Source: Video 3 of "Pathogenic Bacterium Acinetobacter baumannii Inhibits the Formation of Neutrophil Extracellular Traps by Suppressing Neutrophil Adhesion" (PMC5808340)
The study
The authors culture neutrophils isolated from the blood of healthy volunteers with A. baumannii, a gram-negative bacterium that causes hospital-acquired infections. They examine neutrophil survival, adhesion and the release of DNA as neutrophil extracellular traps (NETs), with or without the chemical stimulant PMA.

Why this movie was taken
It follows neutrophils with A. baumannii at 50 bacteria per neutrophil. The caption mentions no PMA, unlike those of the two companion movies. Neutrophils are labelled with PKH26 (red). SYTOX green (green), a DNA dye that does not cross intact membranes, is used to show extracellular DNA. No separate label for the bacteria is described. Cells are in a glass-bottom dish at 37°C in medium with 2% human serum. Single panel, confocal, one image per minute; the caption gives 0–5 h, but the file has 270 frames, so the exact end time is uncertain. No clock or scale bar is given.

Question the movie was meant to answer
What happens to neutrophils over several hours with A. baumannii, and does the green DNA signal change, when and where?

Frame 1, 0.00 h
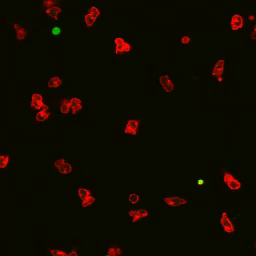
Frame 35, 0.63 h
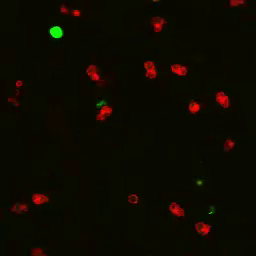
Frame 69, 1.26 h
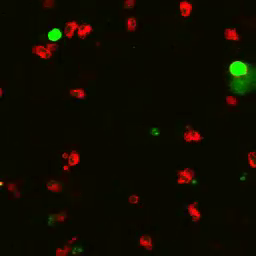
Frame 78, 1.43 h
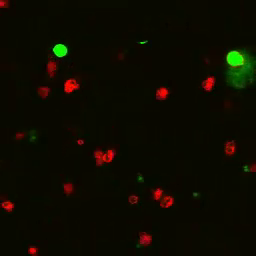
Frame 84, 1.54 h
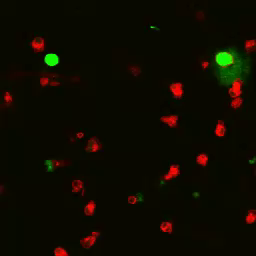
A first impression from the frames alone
A dead cell with no visible PKH26 rim swells for hours without bursting, while a PKH26-rimmed corpse bursts within about a minute. The first body more than doubles in apparent diameter between 0 and about 3.6 h and stays smooth and round, without shedding a visible cloud. No PKH26 rim can be seen around it. The second corpse does have a PKH26 rim and releases its cloud abruptly between 1.13 and 1.15 h. In PMA-treated neutrophils, swelling chromatin is known to rupture the enclosing membrane. My inference is that a retained membrane may store swelling pressure and fail suddenly, whereas a body without that membrane could expand slowly as a gel. This would make the state of the envelope, rather than the stimulus, decide between a burst and slow swelling. Saturated SYTOX signal may hide a thin rim.

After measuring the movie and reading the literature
One dead neutrophil slowly swells without visible bursting
One already-dead neutrophil with no detectable membrane stain slowly widened for hours without visibly spilling DNA while one with a stained rim spilled DNA within a minute, but in the companion movie only 3 of 6 measured stained-rim cells spilled DNA, so having a rim is not enough to predict a burst.

The key limit comes first: there is one rimless body, so whether a membrane rim is necessary for sudden release cannot be tested. No z-stack, unsaturated image or control lacking both bacteria and PMA is available. I could test only whether a rim is sufficient.

The contrast itself is real. Body 1 is SYTOX-positive from the first frame, so its membrane is already permeable. Its half-maximum diameter rises from 7.7 to 12.4 px by frame 37 and 16.0 px by frame 133, and thresholded diameter later reaches 18.6 px. The edge stays 1-3 px wide and a nearby PKH26 ring does not grow, so early growth is unlikely to be mainly bloom or focus, although focus does flicker and brightness saturates by frame 8. It sheds no visible cloud through frame 144. Afterwards it is notched, partly hidden and out of plane at times, so its later size is less secure.

Body 1 has no detectable PKH26 rim: its edge is grey, with little more red excess than unlabelled bacteria. Body 2 has a true rim over 97% of its perimeter. Its cloud appears between frames 62 and 63, yet sphere and rim remain for hours, shrinking from 17 to about 14.5 px.

In the PMA movie, 3 of 6 measured rimmed bodies release DNA. A, B and C keep complete rims without release for about 150-160 frames; D, E and K have equally complete rims and release abruptly after 50-64 frames. D and E keep sphere and rim, reproducing body 2. A rim is thus not sufficient for bursting within the time seen. Evidence on the other side: A, B and C may burst later; K, L and Mx open or lose their rims at release; and rimmed bodies enlarge only about 10-13%, so a rim may restrain swelling.

The best explanation, an inference, is that body 1 was an already permeable corpse whose chromatin decondensed slowly, while body 2 was a full-sized corpse with a local leak. The source paper does not discuss this. The nearest paper, PMC6138659, already shows chromatin swelling rupturing PKH26-labelled membranes after variable delays; PMC10418979 describes local 'shoot' release; PMC5529471 reports SYTOX-positive neutrophils that never release NETs. What remains new is one slow-swelling corpse.

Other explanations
1. First reader's model: envelope state decides burst versus slow gel swelling. For: one body of each kind; all measured releases are from rimmed bodies and abrupt; rimless body 1 grew far more than rimmed bodies; K, L and Mx lose or open their rim. Against: 3 of 6 rimmed bodies do not release in the time seen; rimmed bodies still expand; rim persists after release in body 2, D and E. As a complete deciding rule about 12%. The weaker part, a swelling-loaded membrane that fails suddenly, is established for PMA (PMC6138659) and is not new.
2. Body 1's growth is optical: focus/depth, saturation bloom or dye loading. For: saturation by frame 8, flickering dot, later jumps in section. Against: sharp edge, near-monotone growth while stationary, neighbouring ring does not grow. As main cause about 15%; as contributor very likely.
3. Body 1 has an intact but poorly stained, bleached or saturation-hidden membrane. About 35%; compatible with the best explanation. The required test (unsaturated z-stack) cannot be run.
4. Body 2's cloud came from a hidden neighbour. For: field edge, a neutrophil touches it at frame 62. Against: cloud stays attached and moves with the sphere; same geometry in D and E. About 15%.
5. Bacterial action on body 1: untestable, as no movie without bacteria and PMA was supplied.

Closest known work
Nearest: PMC6138659 (Neubert 2018, passages opened): chromatin swelling in PMA-treated neutrophils fills the cell and ruptures the membrane; membrane imaged with PKH26; larger cells rupture later and large intact ones accumulate. Same: swelling held by a membrane, sudden rupture, variable delay (which also explains A, B, C). Differs: no rimless corpse from time zero. Left as new: only the one slow-swelling rimless body without PMA.
PMC5529471 (passages opened): S. aureus exposure gives NET release or SYTOX-positive cells that never expel DNA. Same: both fates in one culture. Differs: passages read give no diameter growth or rim.
PMC10418979 (passages opened): 'shoot' release through a local pore; resembles body 2, D and E; fixed cells, PMA/A23187.
PMC5423591 (passages opened): ionomycin gives early permeability and slow leakage; necrotic or apoptotic cells retain DNA.
PMC8933507 (abstract opening only): isolated nuclei swell in low salt; a lead, not a test.
PMC5496873 (abstract opening only): neutrophils engulf A. baumannii; no match seen.

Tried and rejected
Red channel at gain 3 showed an apparent thin ring on body 1; rejected as PKH26 because red and blue rise together there, nearly as at bacterial edges. The bacterial maximum-red statistic (median 96) was replaced as it is not comparable with a perimeter median. Automatic tracking after frame 145 was not used for volume claims. L and Mx were excluded from the 6 scored bodies for crowding and poor centring, although both release and lose rim; including them gives 5 of 8 releasing. F, G and H were also too crowded to score. A's automatic SYTOX onset (frame 73) was rejected as spurious because its centre is still dark at frame 96; visual onset is about 108-120. C's annulus step of 5.7 at frame 233 was put down to a neighbour's cloud, an inference. Bleaching and a full census were not tested.

